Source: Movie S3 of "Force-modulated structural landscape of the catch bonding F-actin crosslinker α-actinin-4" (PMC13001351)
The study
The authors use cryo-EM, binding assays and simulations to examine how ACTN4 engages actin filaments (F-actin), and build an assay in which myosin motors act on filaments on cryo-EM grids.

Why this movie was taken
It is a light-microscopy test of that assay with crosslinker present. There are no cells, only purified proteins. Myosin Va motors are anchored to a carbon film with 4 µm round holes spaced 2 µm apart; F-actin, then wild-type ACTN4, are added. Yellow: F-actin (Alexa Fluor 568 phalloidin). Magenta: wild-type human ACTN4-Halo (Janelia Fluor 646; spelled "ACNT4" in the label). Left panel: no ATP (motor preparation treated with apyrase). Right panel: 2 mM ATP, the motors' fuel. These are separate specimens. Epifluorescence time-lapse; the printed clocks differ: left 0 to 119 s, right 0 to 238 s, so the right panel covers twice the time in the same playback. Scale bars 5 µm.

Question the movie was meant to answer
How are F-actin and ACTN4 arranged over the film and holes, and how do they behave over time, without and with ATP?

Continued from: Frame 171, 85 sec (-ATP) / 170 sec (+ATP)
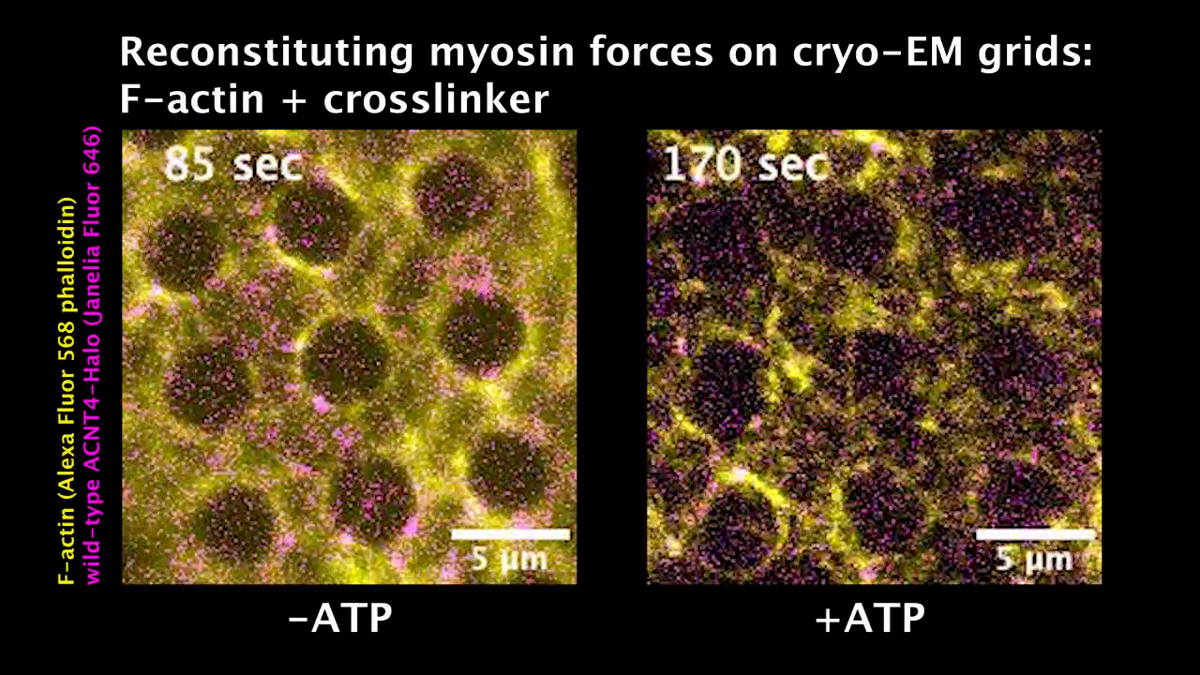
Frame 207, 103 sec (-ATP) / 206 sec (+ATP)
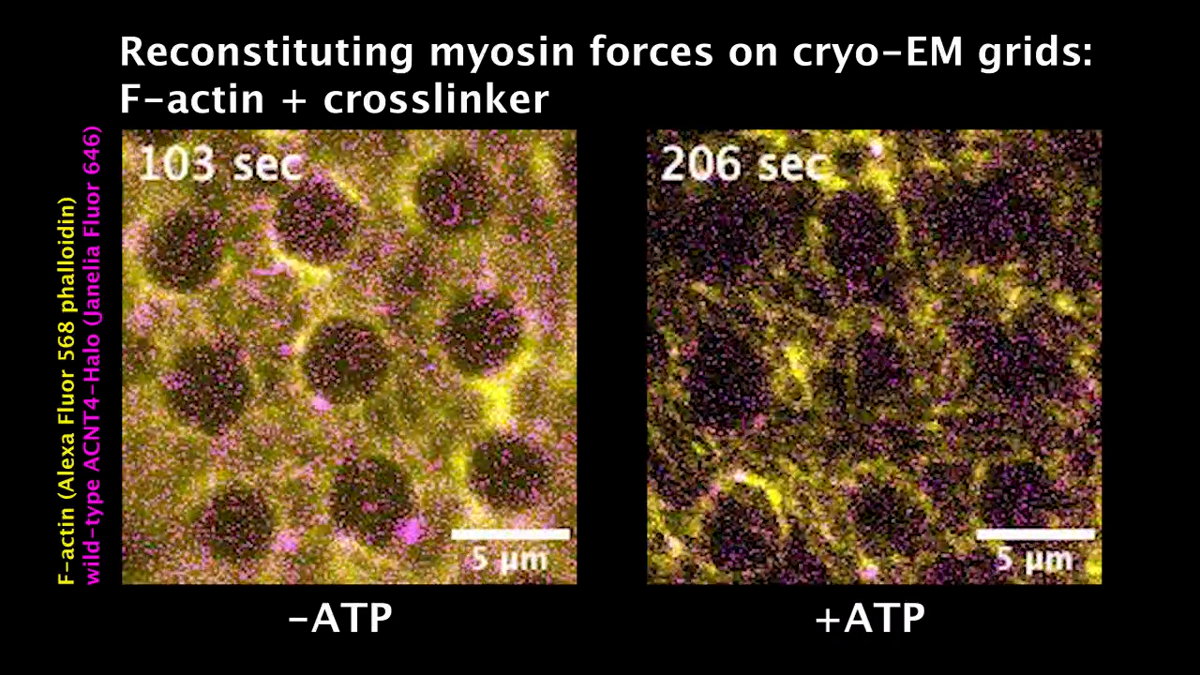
With ATP, myosin Va keeps rebuilding the connections between lasting nodes, and the network still has not collapsed or settled after more than three minutes. F-actin now concentrates above the upper-central hole, beside a bright ACTN4 focus, and a strand runs from there down the hole's right rim. Another strand curved over the central hole's upper-right rim and was gone within a few seconds, whereas the arc on the lower-left hole's upper and right rim has lasted throughout this interval. Rims therefore differ: a strand passes quickly over one and stays on another, probably because the lower-left arc is tied to the ACTN4-bearing junction. The junction and the node beside the left-hand hole persist, although the junction's diagonal branch has just shortened. Crosslinks, motors or entanglement may share the load there.

Without ATP, the arc beneath the upper-central hole and the ACTN4 punctum below the central hole remain, as rigor predicts. F-actin below the right-hand hole is brighter again, in keeping with the repeating swings. The ACTN4 punctum beside the lower-central hole has been present and similarly bright since the first frame. It stands out more now because the ACTN4 signal around it has faded, so there is no evidence of new capture.

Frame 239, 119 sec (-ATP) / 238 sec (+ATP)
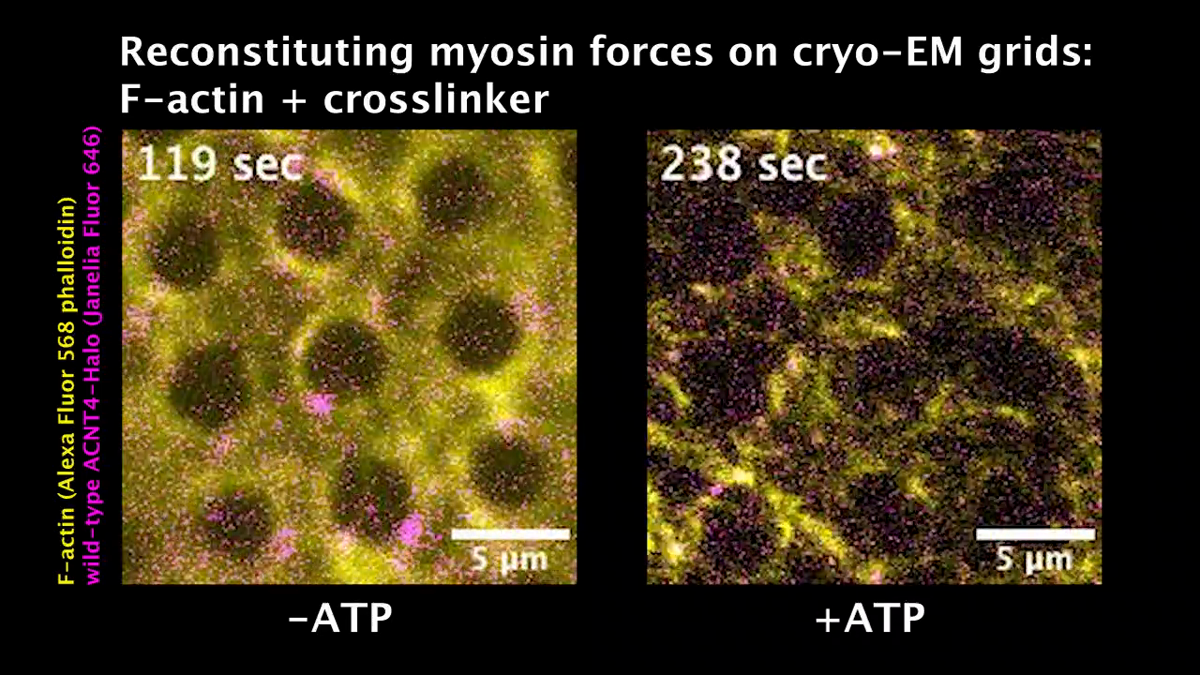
With ATP, myosin Va is still turning over the network at the end: after nearly four minutes, F-actin has neither collapsed into one mass nor frozen. The dense F-actin above the upper-central hole has thinned, while a strand along the central hole's upper rim lasts several seconds. Between the central and right-hand holes, another strand forms straight, fades, then reappears bent, as expected if filaments are pushed and buckled, although focus could contribute. The lower-left junction keeps its ACTN4 and has regained a long diagonal branch, so its earlier shortening was reversible. The node beside the left-hand hole still shows a modest ACTN4 spot, so crosslinker may help hold it, alongside motors or entanglement. The ACTN4 focus that travelled earlier now rests by the left-hand hole, so transport along this film can stall. ACTN4 may couple strands, but its presence has not stopped the motors.

Without ATP, rigor still preserves the main F-actin layout and the ACTN4 puncta. Softer hole edges suggest focus drift, so the dimmer arcs need not mean filament loss.

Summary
Anchored myosin Va holds actin in rigor without ATP and pulls it with ATP, while ACTN4 can tie filaments together. Without ATP, F-actin coated the film and rimmed many holes from 0 s, and prominent ACTN4 puncta stayed in place to 119 s. Film patches brightened and dimmed about every 10 s without changing pattern, probably through lighting or film flexing, and focus softened late. With ATP, F-actin was already patchy at 0 s. Strands formed, bent, disappeared and returned within seconds, taut-looking lines crossed hole margins near 86 s, and turnover continued to 238 s without collapse into one mass. Over 40 s the F-actin pattern kept a correlation of about 0.93 without ATP but 0.7 with it.

With ATP, ACTN4 behaved in two ways. The lower-left junction's core and the lower bundle's tip moved only with the field, about 0.5 µm in all. One upper-left focus instead travelled about 4.3 µm relative to the holes, fastest at about 45 nm/s between 60 and 124 s, then nearly stopped at the left-hand hole. Its upper neighbour shifted the other way near 70 to 80 s before the clock covered it. The dense lower-left actin drew into a bundle on the fixed core, shifted roughly 1 µm along the sampled line, then thinned, most sharply at 135 to 145 s.

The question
The movie answers this partly. Without ATP, F-actin and ACTN4 spread over the film, with actin arcs at rims and ACTN4 puncta, and the arrangement largely persists (0, 3, 25 and 85 s; focus limits 119 s). With ATP, actin forms patches and strands on film and rims, with occasional probable spans across holes, and it reorganises continuously (0 and 6 s for fast change; 50, 170 and 238 s for turnover). ACTN4 is sparse, with fixed foci on some junctions and a few moving ones. In the companion movie without ACTN4, actin is likewise stable without ATP and mobile with it, but forms a more even mesh when moving. ACTN4 therefore does not prevent motor activity, and stronger bundling with it is suggested. The movies do not show that ACTN4 bears force or slows strands, and single specimens cannot exclude loading differences.

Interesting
Without ATP, F-actin curves along hole rims of about 2 µm radius, tighter than single filaments usually bend thermally. The companion movie shows similar rings without ACTN4, so the crosslinker is not needed. Carbon edges or rim motors may capture filaments, or short filaments may line up there. With ATP, the lower-left rim arc rose from about 1.5 to 2.7 times the field by 184 s, so a rim beside an anchor can gather F-actin even while motors run. Motor-free films and cryo-EM of rims would separate these causes.

With ATP, an ACTN4 focus crosses several micrometres of film slowly and unevenly, and another beside the lower-left core jumps almost 1 µm between 162 and 164 s. I am sure of both movements, which exceed field drift. Motors probably drag ACTN4-bound actin against other attachments, and the jump may be a release, but neither towing filaments nor rupture is resolved. Tracking foci at higher resolution across ACTN4 doses would test it.

With ATP, the dense lower-left actin is lost while the ACTN4 core beneath it stays. Opposing motors may stall a crosslinked bundle until filaments slip away, but an ACTN4 aggregate stuck to carbon would also stay. Actin-free films and photobleaching recovery would help.

